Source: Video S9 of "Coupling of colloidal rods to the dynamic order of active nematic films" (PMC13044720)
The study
The authors place micrometre-scale magnetic rods in the water just above a film of dense microtubule bundles driven by kinesin motors at an oil-water interface, and track rods and film to study the film's order, flows and hydrodynamic forces. It is a purified in vitro system, with no cells.

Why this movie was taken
It is one of five example videos in which a magnetic field turned a rod away from the local director (the local microtubule alignment direction) and was removed before the video starts. The dark elongated object at the centre is the rod, about 5 µm above the film; the streaky grey texture is the film, contrast-enhanced to show its alignment. Imaging is probably bright-field. Single panel, acquired at 1 frame per second; frames appear repeated in the file (about 50 distinct of 152). No clock or scale bar; rods in the study are 10-30 µm long. The view may be centred on the rod (not stated).

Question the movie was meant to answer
What does the rod's orientation do relative to the local film texture once the field is off?

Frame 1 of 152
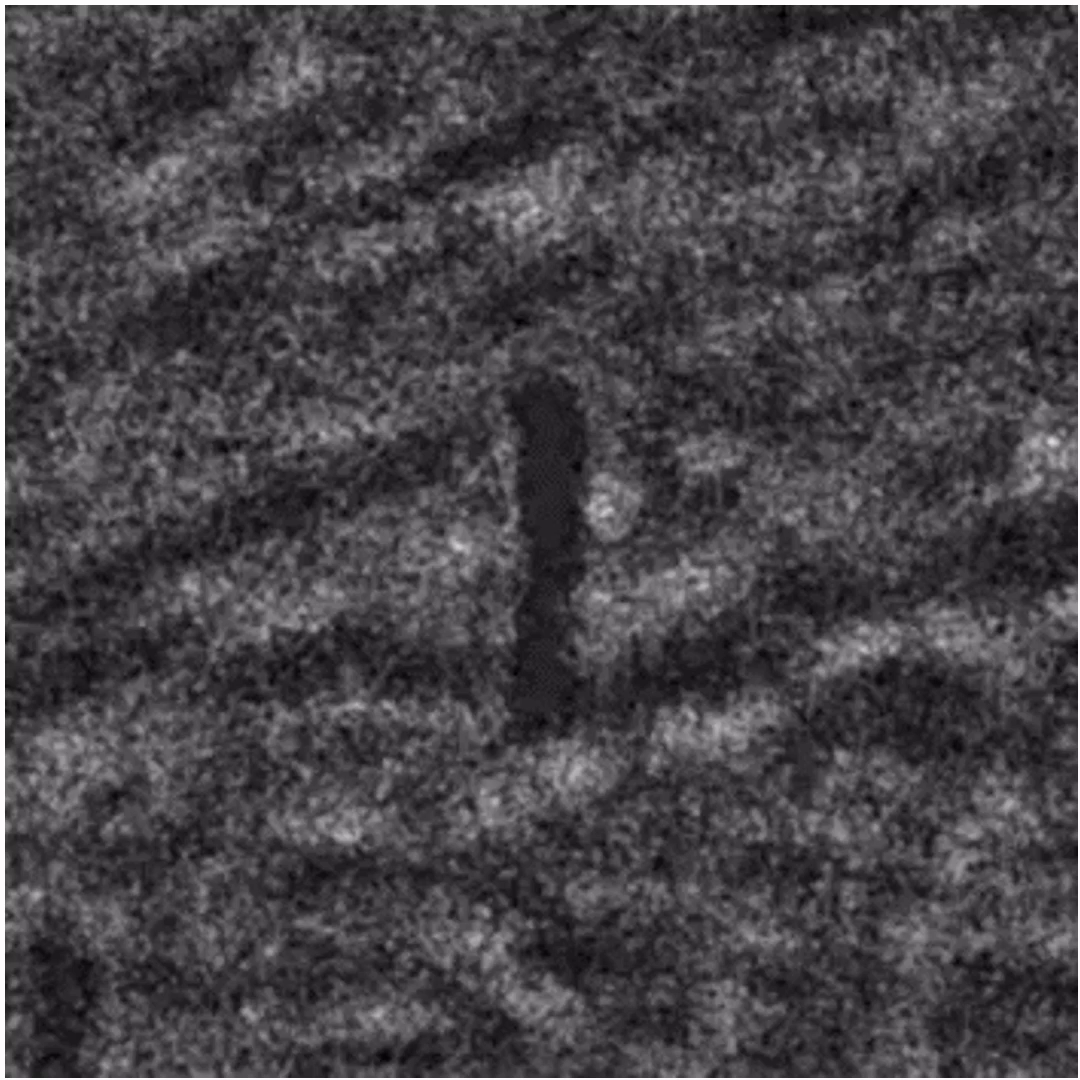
The film is a dense, two-dimensional layer of microtubule bundles held at an oil-water interface. In preparations of this kind, clusters of kinesin burn ATP and walk along neighbouring microtubules, sliding those of opposite polarity apart. Bundles therefore lengthen, buckle and drag the surrounding fluid, so the film keeps stirring itself and its alignment rarely stays uniform for long. The magnetic rod is passive once the field is off, and sits in water about 5 µm above the bundles. It probably feels the film mainly through flow: vorticity would spin it regardless of alignment, whereas stretching or shear set by the bundles could turn it toward the director. Direct contact with bundles seems less likely at that height. The experiment asks which way the rod turns once it is free.

At the start, the rod is strongly misaligned. The bundles beneath and around it run as roughly parallel streaks, tilted some 20° from the perpendicular to the rod, so the rod crosses the local director at about 70°. The film is fairly well ordered here, with no clear defect beside the rod, although streaks below its lower end bend to another direction. One frame cannot show flow or rotation, so whether the motors are active must come from later frames.

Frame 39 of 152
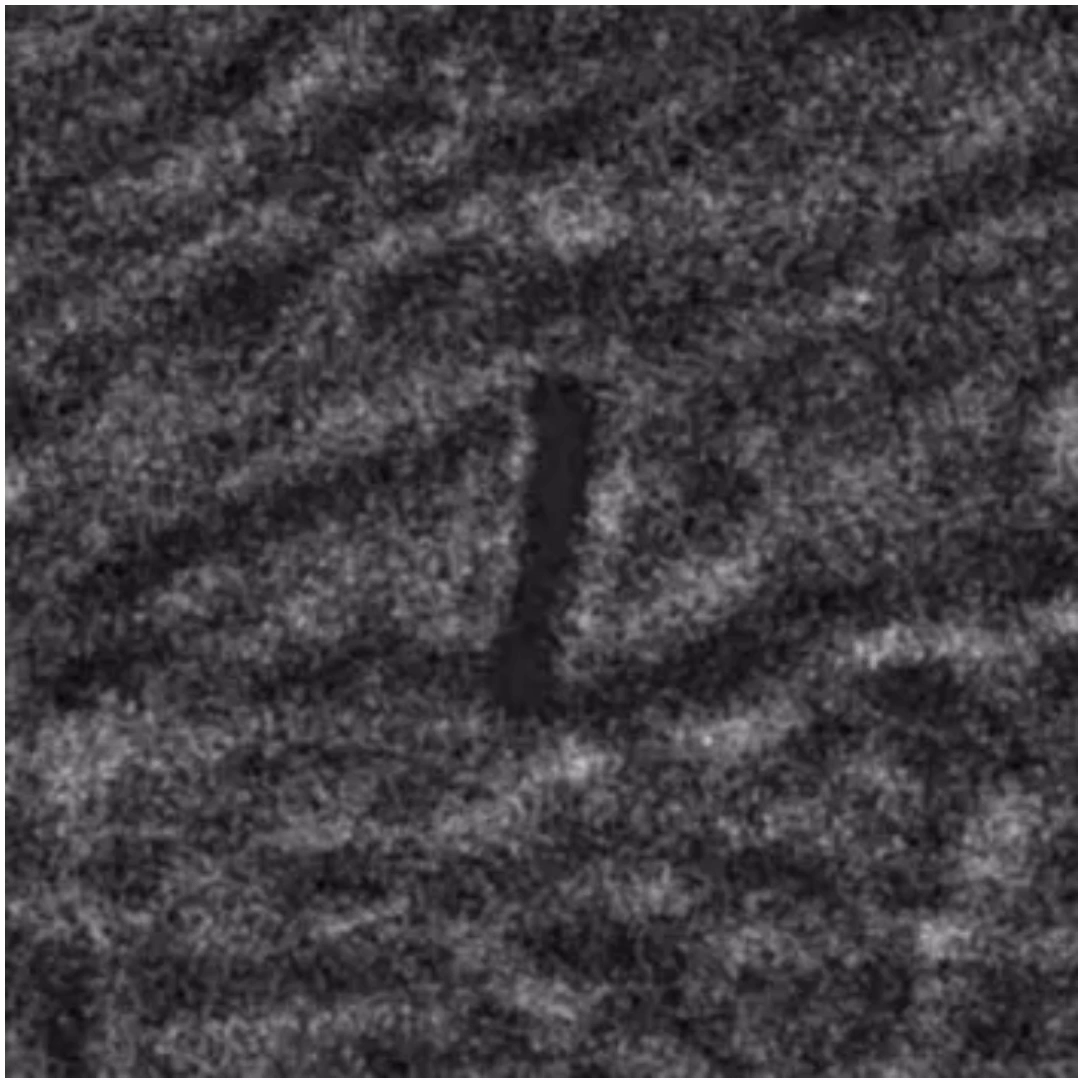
The rod has begun to turn toward the local director by the shorter route. Its long axis has rotated about 8-10°, narrowing the angle to the neighbouring bundles from 70-75° to roughly 60°. The first image is simply held until the frame before this one, so the earlier stillness is not a lag in the rod's response. The whole turn happens between two successive images, nominally 1 s apart.

The film has also rearranged. Streaks beyond the rod's upper end have shifted and steepened, and the oblique ones below its lower end have largely lost their earlier pattern, as expected if kinesin is still sliding bundles and driving flow. Bundles above the rod have moved right relative to those below, a shear that would turn the rod the way it went. Beside the rod, the director has kept its direction or tilted slightly toward the rod, opposite to the rod's turn. That hints at alignment by shear or stretching flow rather than simple co-rotation with a vortex, but a turn this small could still include chance flow or Brownian rotation.

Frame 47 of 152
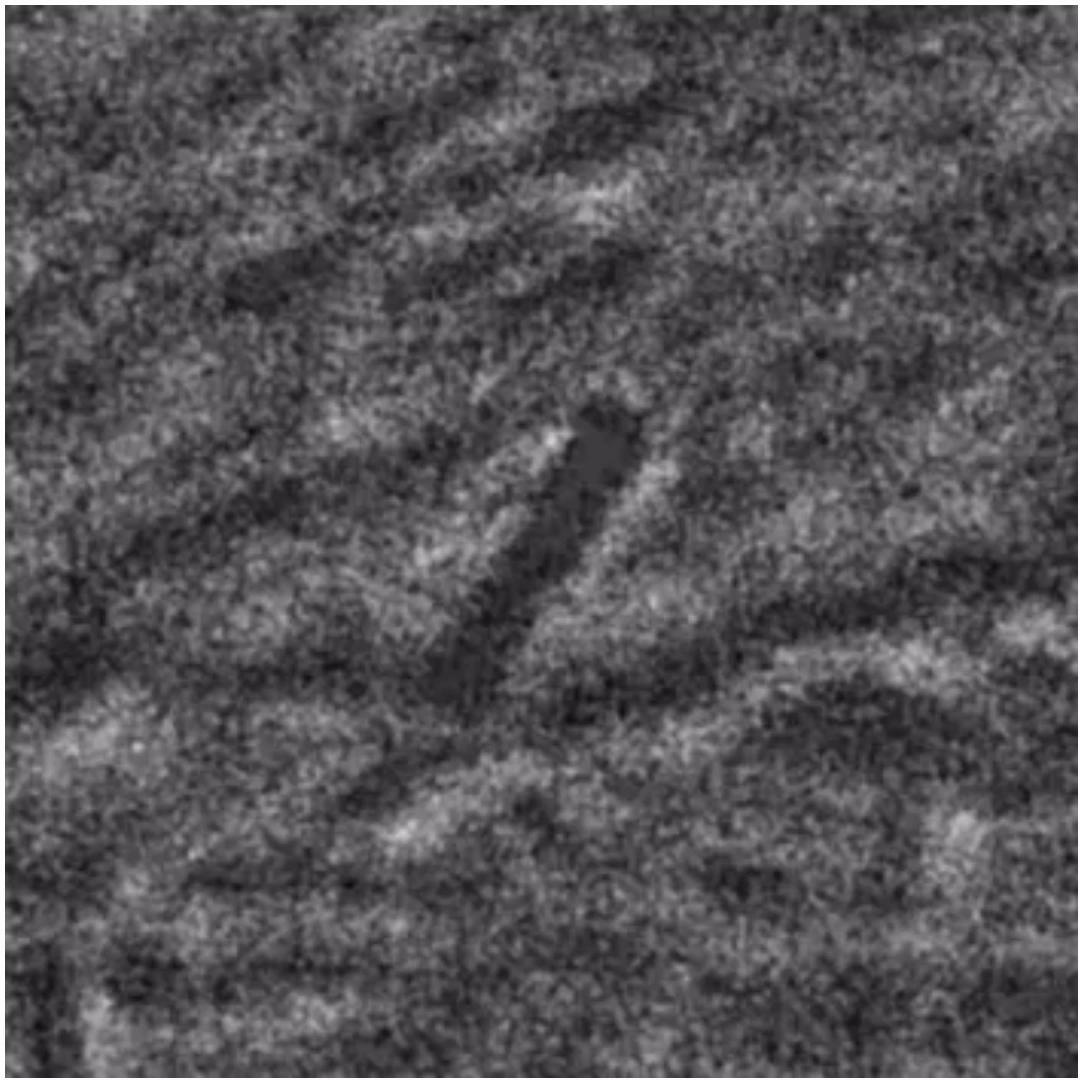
The rod is now turning quickly toward the director. It has swung about another 20° the same way, cutting its angle to the neighbouring bundles from about 60° to just under 40°. The angle closed at every new image over about 6 s. Brownian rotation could give a rod of this size class a few degrees of random turn per second, depending on its length, but so many steps in one sense make chance alone unlikely.

Kinesin-driven sliding is probably supplying part of the torque. Bundles above the rod move right relative to those below in each step, and the bundles beside the rod kept their tilt, so rod and film are not spinning together. The visible shear, roughly 0.03 per second, would turn a slender rod only 1-2° per second at these angles, whereas the rod turns 3-6°. Large-scale shear therefore has the right sense but explains only a third to a half of this turn. Stronger flow close to the rod, stretching too local for the texture to show, or chance in the helpful direction could supply the rest. To the right of the lower end, separate segments now form a continuous, arched band, possibly bundles beginning to bend.

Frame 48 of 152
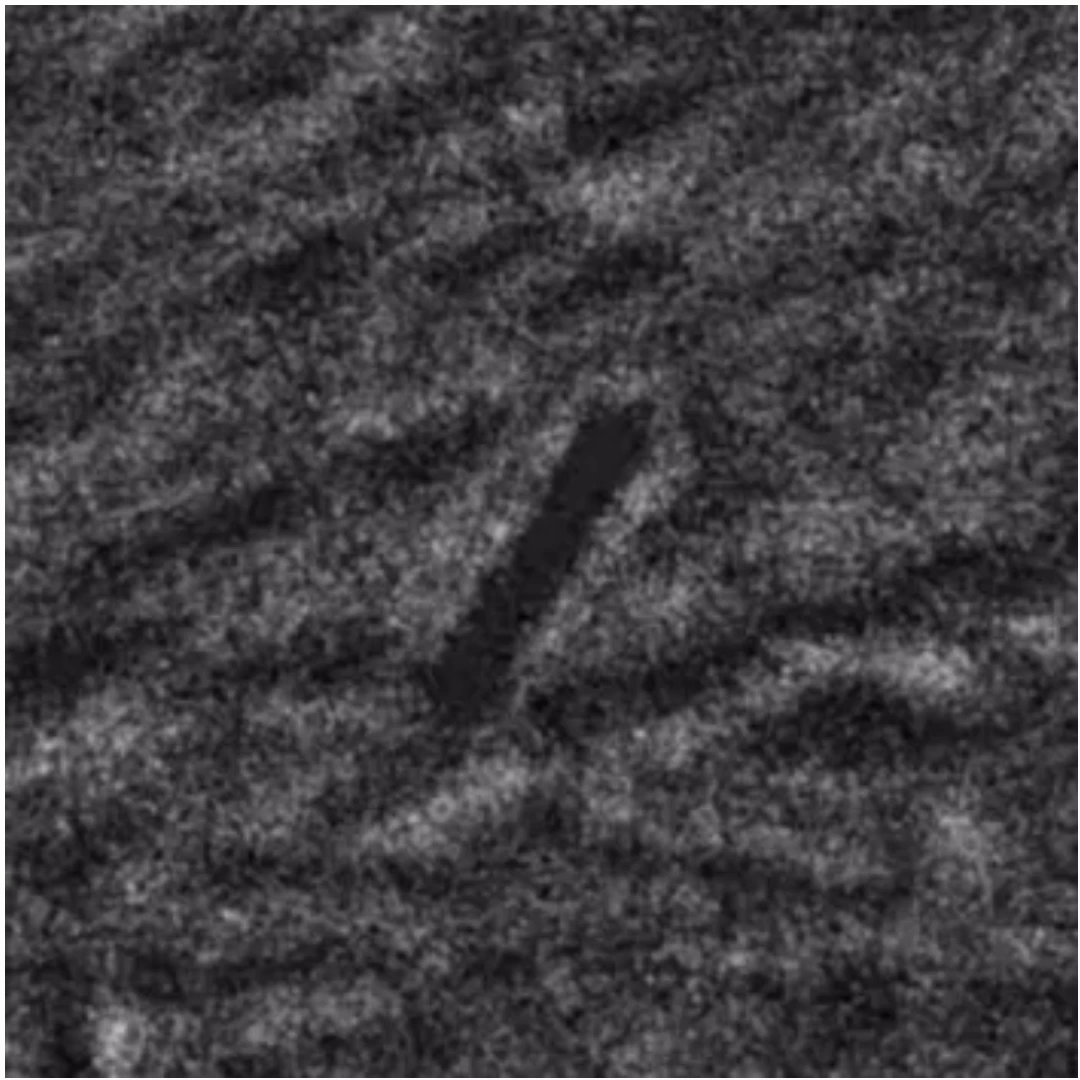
The rod has hardly turned in this step, by no more than a degree or two, which is close to what can be measured because its outline is softer in the earlier image. It still crosses the neighbouring bundles at roughly 40°. If consecutive images are 1 s apart, the turn is less even than I implied by calling it steady. One short interval can't show that the rod has stopped, and it is still too far from the director to have settled.

The film, by contrast, keeps moving, so the motors have probably not stalled. Relative to the rod, bundle segments beyond its upper end shift slightly up and along the director, while the segment below its lower end slips a little further the opposite way. That is the same sense of motion as before, consistent with continued shear or stretching along the bundles. The arched band beside the lower end persists, with no clear further bending.

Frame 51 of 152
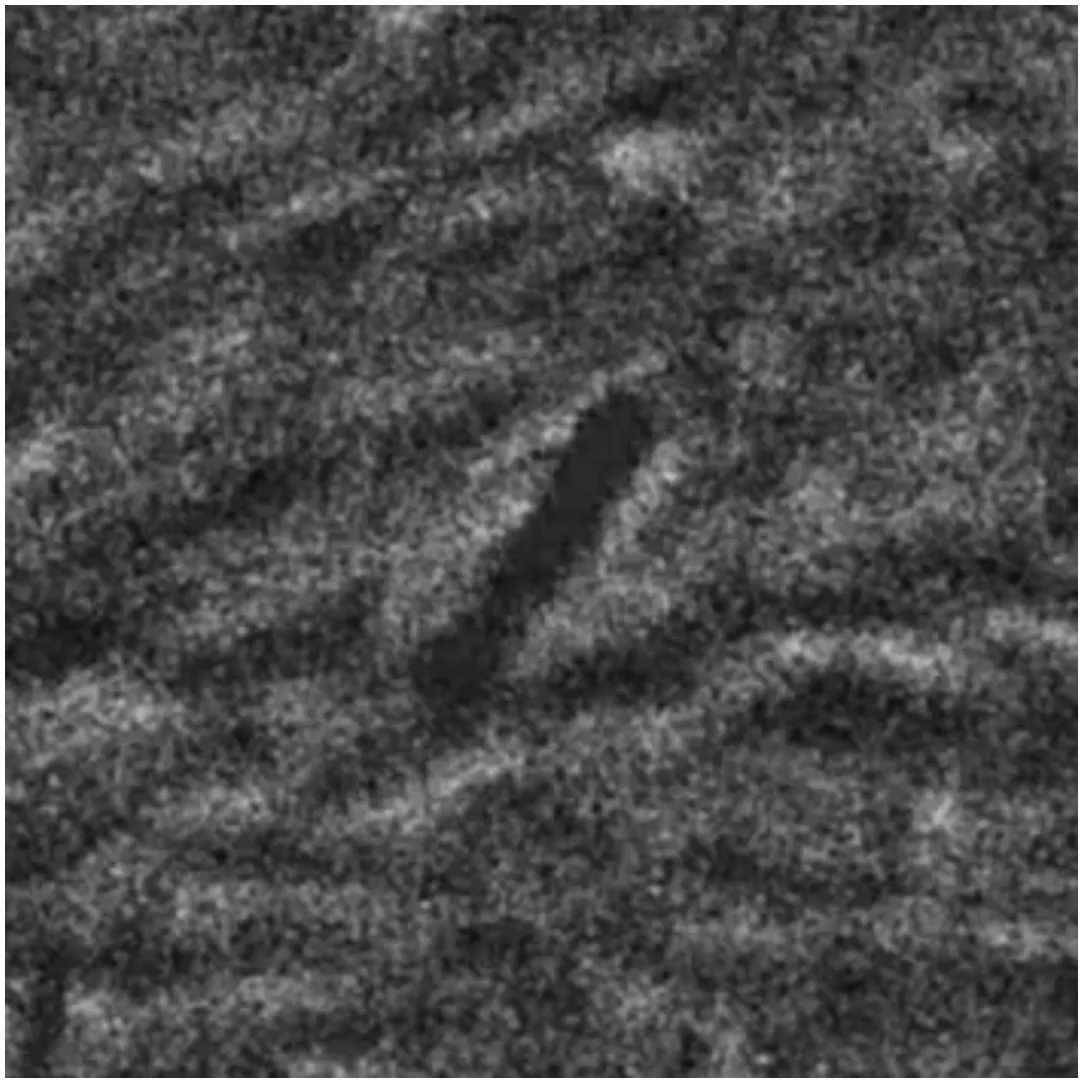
The rod rocks rather than advancing. It first swings back about 4° from the director, then regains 4-5° in the last image, for a net gain of no more than about 2°. It still crosses the bundles at roughly 35-40°. Back-and-forth steps of this size are what Brownian rotation could give a rod 10-20 µm long, with fluctuating flow and outline error also contributing.

The film keeps flowing beneath it. Relative to the rod, bundles beyond the upper end move up and to the right, while those beyond the lower end move left and less far up. The shared upward part suggests that film and rod are drifting past each other, if the view tracks the rod. The remaining difference would carry the rod's ends apart toward alignment, yet the rod makes almost no net turn. Below the lower end, bundle segments now line up almost continuously with the arched band, perhaps brought together by kinesin-driven sliding.

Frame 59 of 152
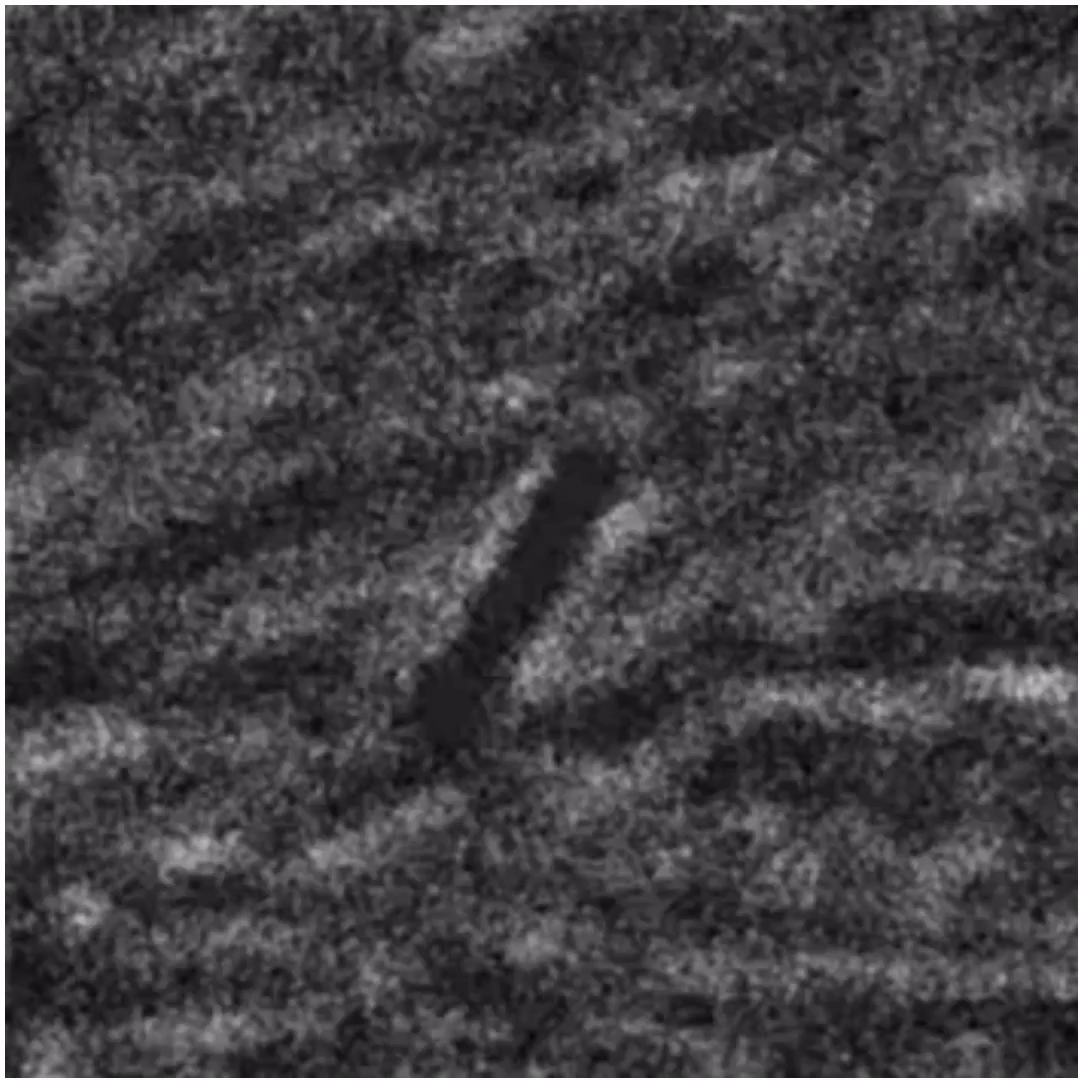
The rod's approach to the director has stalled and slightly reversed. Its long axis holds for two images, backs away from the neighbouring bundles by about 3-5° midway through the interval, and then barely turns. It again crosses them at roughly 40°, because the bundles keep almost the same tilt. This setback is only a little beyond outline error, and Brownian rotation or a brief local eddy could explain it. Alignment therefore looks like a noisy bias rather than a smooth relaxation.

The film is still active. Relative to the rod, bundles beyond its upper end slide up and right along the director, while those below its lower end slide left. That shear should have kept turning the rod toward the director, so film-scale motion does not predict each small turn of the rod. The arched band, meanwhile, has flattened into a nearly straight streak rather than buckling, probably because kinesin-driven extension pulled it taut or flow straightened it. The late downward shift is shared by rod and film, so it may be recentring of the view.

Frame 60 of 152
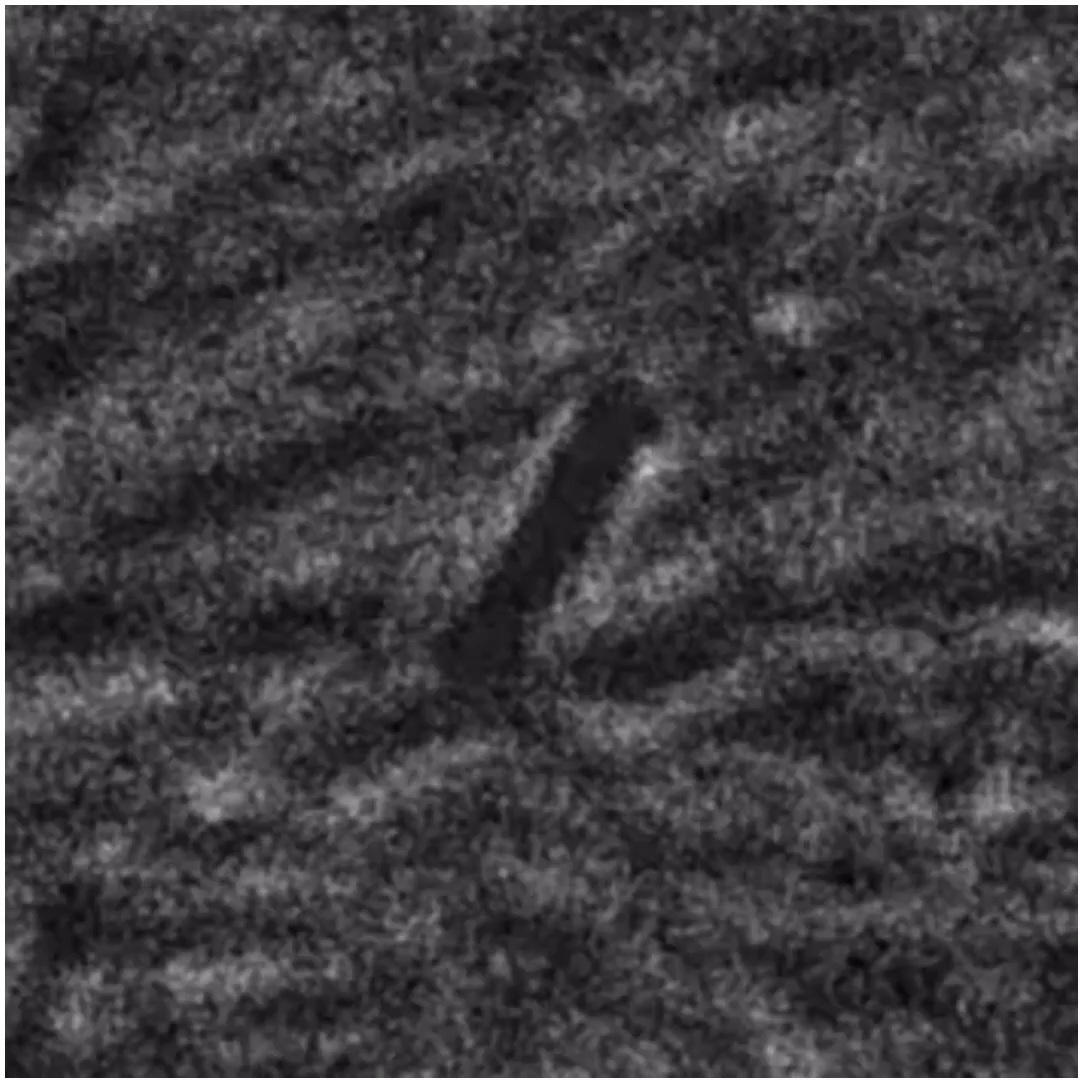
The rod's alignment remains stalled: it turns by no more than 1-2° toward the director, within outline error, and still crosses the neighbouring bundles at roughly 40°. The small setback has not grown, so it doesn't show sustained rotation away from the director.

Rod and nearly all bundles shift together, reversing the previous shared displacement and returning the rod to mid-view. That supports recentring of the view rather than flow. With this shift removed, bundle segments below the rod barely move, while one beyond its upper end slips farther along the director. Kinesin is probably still driving uneven film motion, but shear near the rod seems weak in this step, which may be why it hardly turns.

The band beside the lower end again joins the oblique bundle to its left through a clear bend. My earlier reading that it had been pulled nearly straight was therefore too strong. Bundles may be reconnecting there, though changing contrast could also make the link visible.

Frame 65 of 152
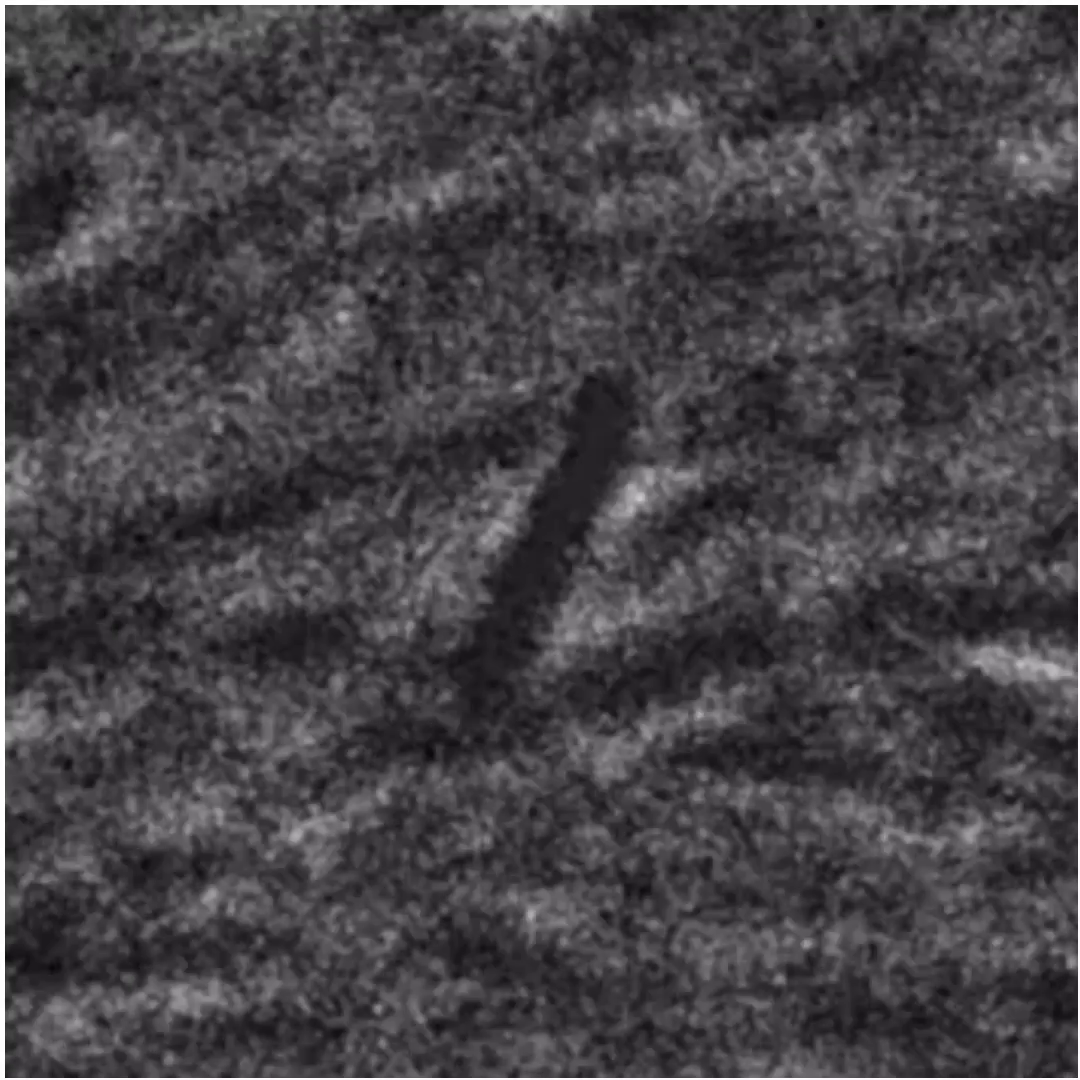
The rod is now wavering about an angle it cannot yet get past. It first turns toward the director by 1-3°, then swings away by about 5-7° in one image, and holds there. The net change is only 2-4° away, so it crosses the neighbouring bundles at roughly 45° instead of 40°. The bundles beside it keep nearly the same tilt, so the angle opens because the rod moves. Together with the earlier setback this looks like a real, if modest, reversal. Brownian rotation could produce a step of this size, and a local eddy or changing shear could add to it.

The film is bending to the right of the rod's lower end. The joined band fades in its middle, its left part stays oblique, and its right part tips the other way. Kinesin-driven extension is known to amplify bends in such films and may be doing so here, though no defect is clear. Bundles above the rod still slide right relative to those below, which should favour alignment; film motion again fails to predict the rod's turn.

